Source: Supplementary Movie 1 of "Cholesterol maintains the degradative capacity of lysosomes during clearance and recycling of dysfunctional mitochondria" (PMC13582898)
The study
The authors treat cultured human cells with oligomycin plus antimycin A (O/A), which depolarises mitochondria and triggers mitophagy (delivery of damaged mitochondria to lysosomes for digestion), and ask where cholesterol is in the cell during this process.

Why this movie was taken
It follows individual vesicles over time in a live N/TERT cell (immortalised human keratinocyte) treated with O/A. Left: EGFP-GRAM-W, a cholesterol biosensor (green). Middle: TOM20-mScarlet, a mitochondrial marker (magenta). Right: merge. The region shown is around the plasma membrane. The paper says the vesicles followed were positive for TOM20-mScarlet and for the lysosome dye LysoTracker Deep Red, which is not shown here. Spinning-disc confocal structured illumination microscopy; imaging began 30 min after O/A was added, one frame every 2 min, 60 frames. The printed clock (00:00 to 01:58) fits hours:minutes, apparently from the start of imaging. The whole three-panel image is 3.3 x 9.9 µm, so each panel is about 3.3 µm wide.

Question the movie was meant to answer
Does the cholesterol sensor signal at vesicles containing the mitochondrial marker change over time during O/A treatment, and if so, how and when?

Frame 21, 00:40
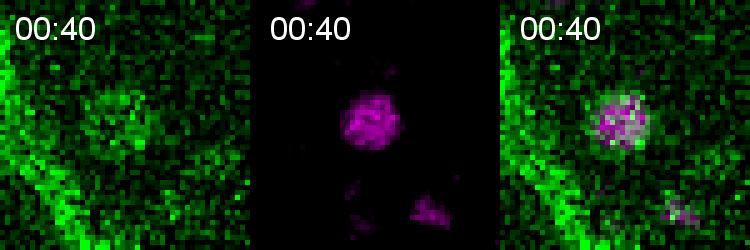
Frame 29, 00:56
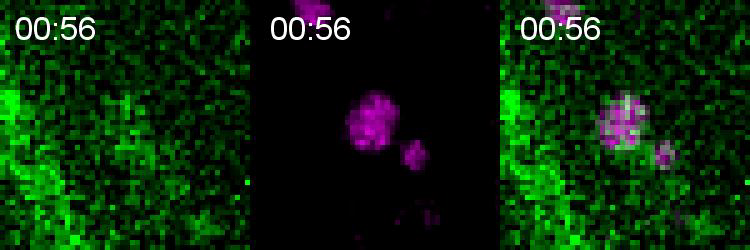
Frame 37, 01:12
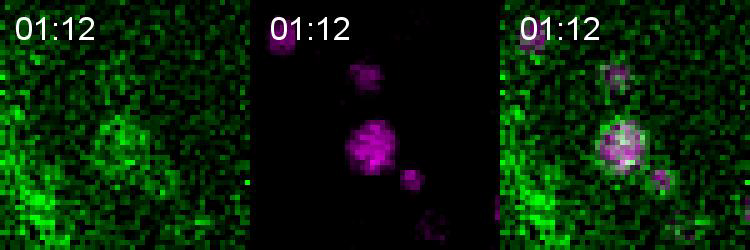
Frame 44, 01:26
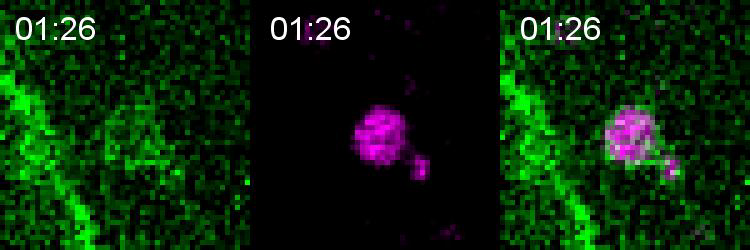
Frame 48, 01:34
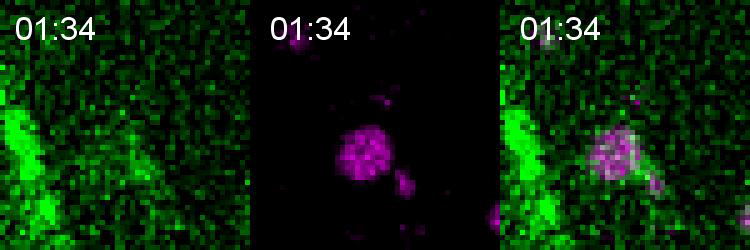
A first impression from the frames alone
Late, stepwise build-up of accessible cholesterol around cargo that was already compact. Seen: the TOM20 body is round and compact from frame 1 with only a faint GRAM-W patch. A broken outline strengthens near frame 21, holds with flicker, and becomes a thick, nearly closed ring from frame 49-50 that is still present at frame 60. The plasma-membrane band is not stronger when the ring is strongest, and the ring lies outside TOM20, so neither a general sensor gain nor bleed-through explains it. Inference: the enclosing membrane matures in lipid composition long after the cargo has rounded up, possibly in discrete deliveries rather than smoothly. GRAM-W also needs anionic lipid (established), so added phosphatidylserine is an alternative to added cholesterol. This is one vesicle, and focus flicker blurs the steps.

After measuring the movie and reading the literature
Cholesterol sensor rim forms late around mitochondria-filled lysosome
Around one lysosome already packed with mitochondrial material, a cholesterol sensor built up over two hours and formed a clear ring only near the end; the paper reports this build-up, and the movie does not show that it came in steps.

Poisoned mitochondria are delivered to lysosomes for digestion. This movie follows one such lysosome in one keratinocyte. The first reader saw a cholesterol-sensor outline form late, in steps, around cargo that was already round.

What the movie cannot test comes first. There is no untreated cell, no z-stack, no LysoTracker trace and no second lipid probe, so cause and mechanism are untested here.

The late ring is real in this vesicle. I tracked it on TOM20 alone and measured green on the side away from the plasma membrane. The rim rose from 35 to 88 units while empty cytoplasm stayed near zero. A clear ring was present in 10 of the last 12 frames and 0 of the 48 before. It lies outside TOM20, whose radius changed little.

Simple artefacts do not explain it. Background stayed flat and the plasma membrane did not brighten. Early TOM20 spots carried little green. Recentring green did not reveal an equally hollow early ring. TOM20 size and sharpness drift slightly, so focus is imperfect, but the rise survives correction for either.

The steps are not shown. A ramp fits the rim about as well as two steps. Hollowness jumps at frame 50 against a straight line, but not against a smooth curve; the rim's other break is a drop at frame 32. The rim did not climb steadily between frames 21 and 48. Late acceleration is the safest description. The early signal was also more than a faint patch: a filled disc that faded as the ring grew, of unknown origin.

The likeliest cause is the paper's: cholesterol moved onto the lysosome by the PI4P-driven carrier OSBP. A serious rival is that PI4P itself helps recruit the sensor, because its parent domain binds PI4P with cholesterol. Filipin and D4H support real cholesterol gain in populations, not in this vesicle.

The paper already reports the build-up in its text and movie legend, and a reviewer noted that the cargo came first. Its fixed two-hour cells show the same rings. I could not open Fig. 1e. The text says 40 minutes; here the clear ring came about 128 minutes after drug.

Little is left as new: one vesicle's timing and its change from filled to hollow. Other vesicles were too few to show a repeat.

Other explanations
1. Added anionic lipid (PI4P or PS) rather than only cholesterol. For: the purified parent GRAM domain binds cholesterol liposomes containing PS, PA, PI4P or PI(4,5)P2, and liposomes with PS alone; lysosomal PI4P rises before GRAM-W in this system. Against: filipin and D4H also rise in the population; neither was imaged in this vesicle. As contributor about 40%; as main cause about 15%.

2. Focus change from cap to equator turning a disc into a ring. For: early disc, late hollow; dips near frames 32 and 55; TOM20 radius and sharpness drift. Against: edge (partial r 0.60) and hollowness (0.72) still rise after correction for TOM20 radius. As main cause about 10%; as source of flicker, likely.

3. Motion blur hiding an early ring. For: 3.0 px per frame early, 2.0 late. Against: recentring gives 18 early, 64 late. About 5%.

4. TOM20 bleed-through. Against: early spots G/M 0.09 and late 0.51 at similar red; ring lies outside TOM20. Under 3% for the rim; could add a little to the early core.

5. Gain rise or plasma-membrane spill-over. Against: a check. Under 3%.

6. True stepwise delivery. For: jump at frame 50 against a straight line (p=0.003). Against: absent against a smooth curve (p=0.27); no gain over a ramp. About 12%.

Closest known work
PMC13582898 (opened, read in part; nearest): the same movie, same rise, with mechanism. Differs: called progressive over 40 min, whereas the clear ring here appears at about 98-118 min of imaging (about 128-148 min after O/A). Left as new: only the single-vesicle timing and the filled-to-hollow change, both n=1.

PMC10600248 (opened at passages): GRAM-W gradually recruited to lysosomal membranes and plasma membrane over 12 h after LDL in HeLa. Same sensor and gradual gain; no mitochondrial cargo.

PMC7957428 (opened at passages): GRAM domain of GRAMD1b binds cholesterol together with PS, PA, PI4P or PI(4,5)P2. Basis of rival 1; no lysosome time course in the passages read.

PMC7617826 (not opened, abstract only): PI4K2A, PI4P and OSBP-family transfer in lysosome repair; related route, started by damage.

PMC11152571 (not opened, abstract only): PI4P makes maturing autophagosomes more negative; related late change, different organelle stage.

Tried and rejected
Stepwise delivery: step, ramp, hinge, polynomial and step-on-curve models with noise nulls and a power simulation. One of four step-on-trend tests favours an upward step (hollowness against a straight line, frame 50); it vanishes against a smooth curve. Not accepted, not excluded.
Rim measured all round replaced by sectors away from plasma membrane and satellite.
Bleed-through, motion blur, gain: rejected for the rim.
Focus: slight drift found; corrected rise survives, flicker not excluded.
Repeat in other vesicles: satellite green 12.7 to 56 may include rim light from the main vesicle; remote spots are too few after frame 20 (4) and absent after 40.
Plasma-membrane values are clipped early; bleaching and movement out of view are not separated.

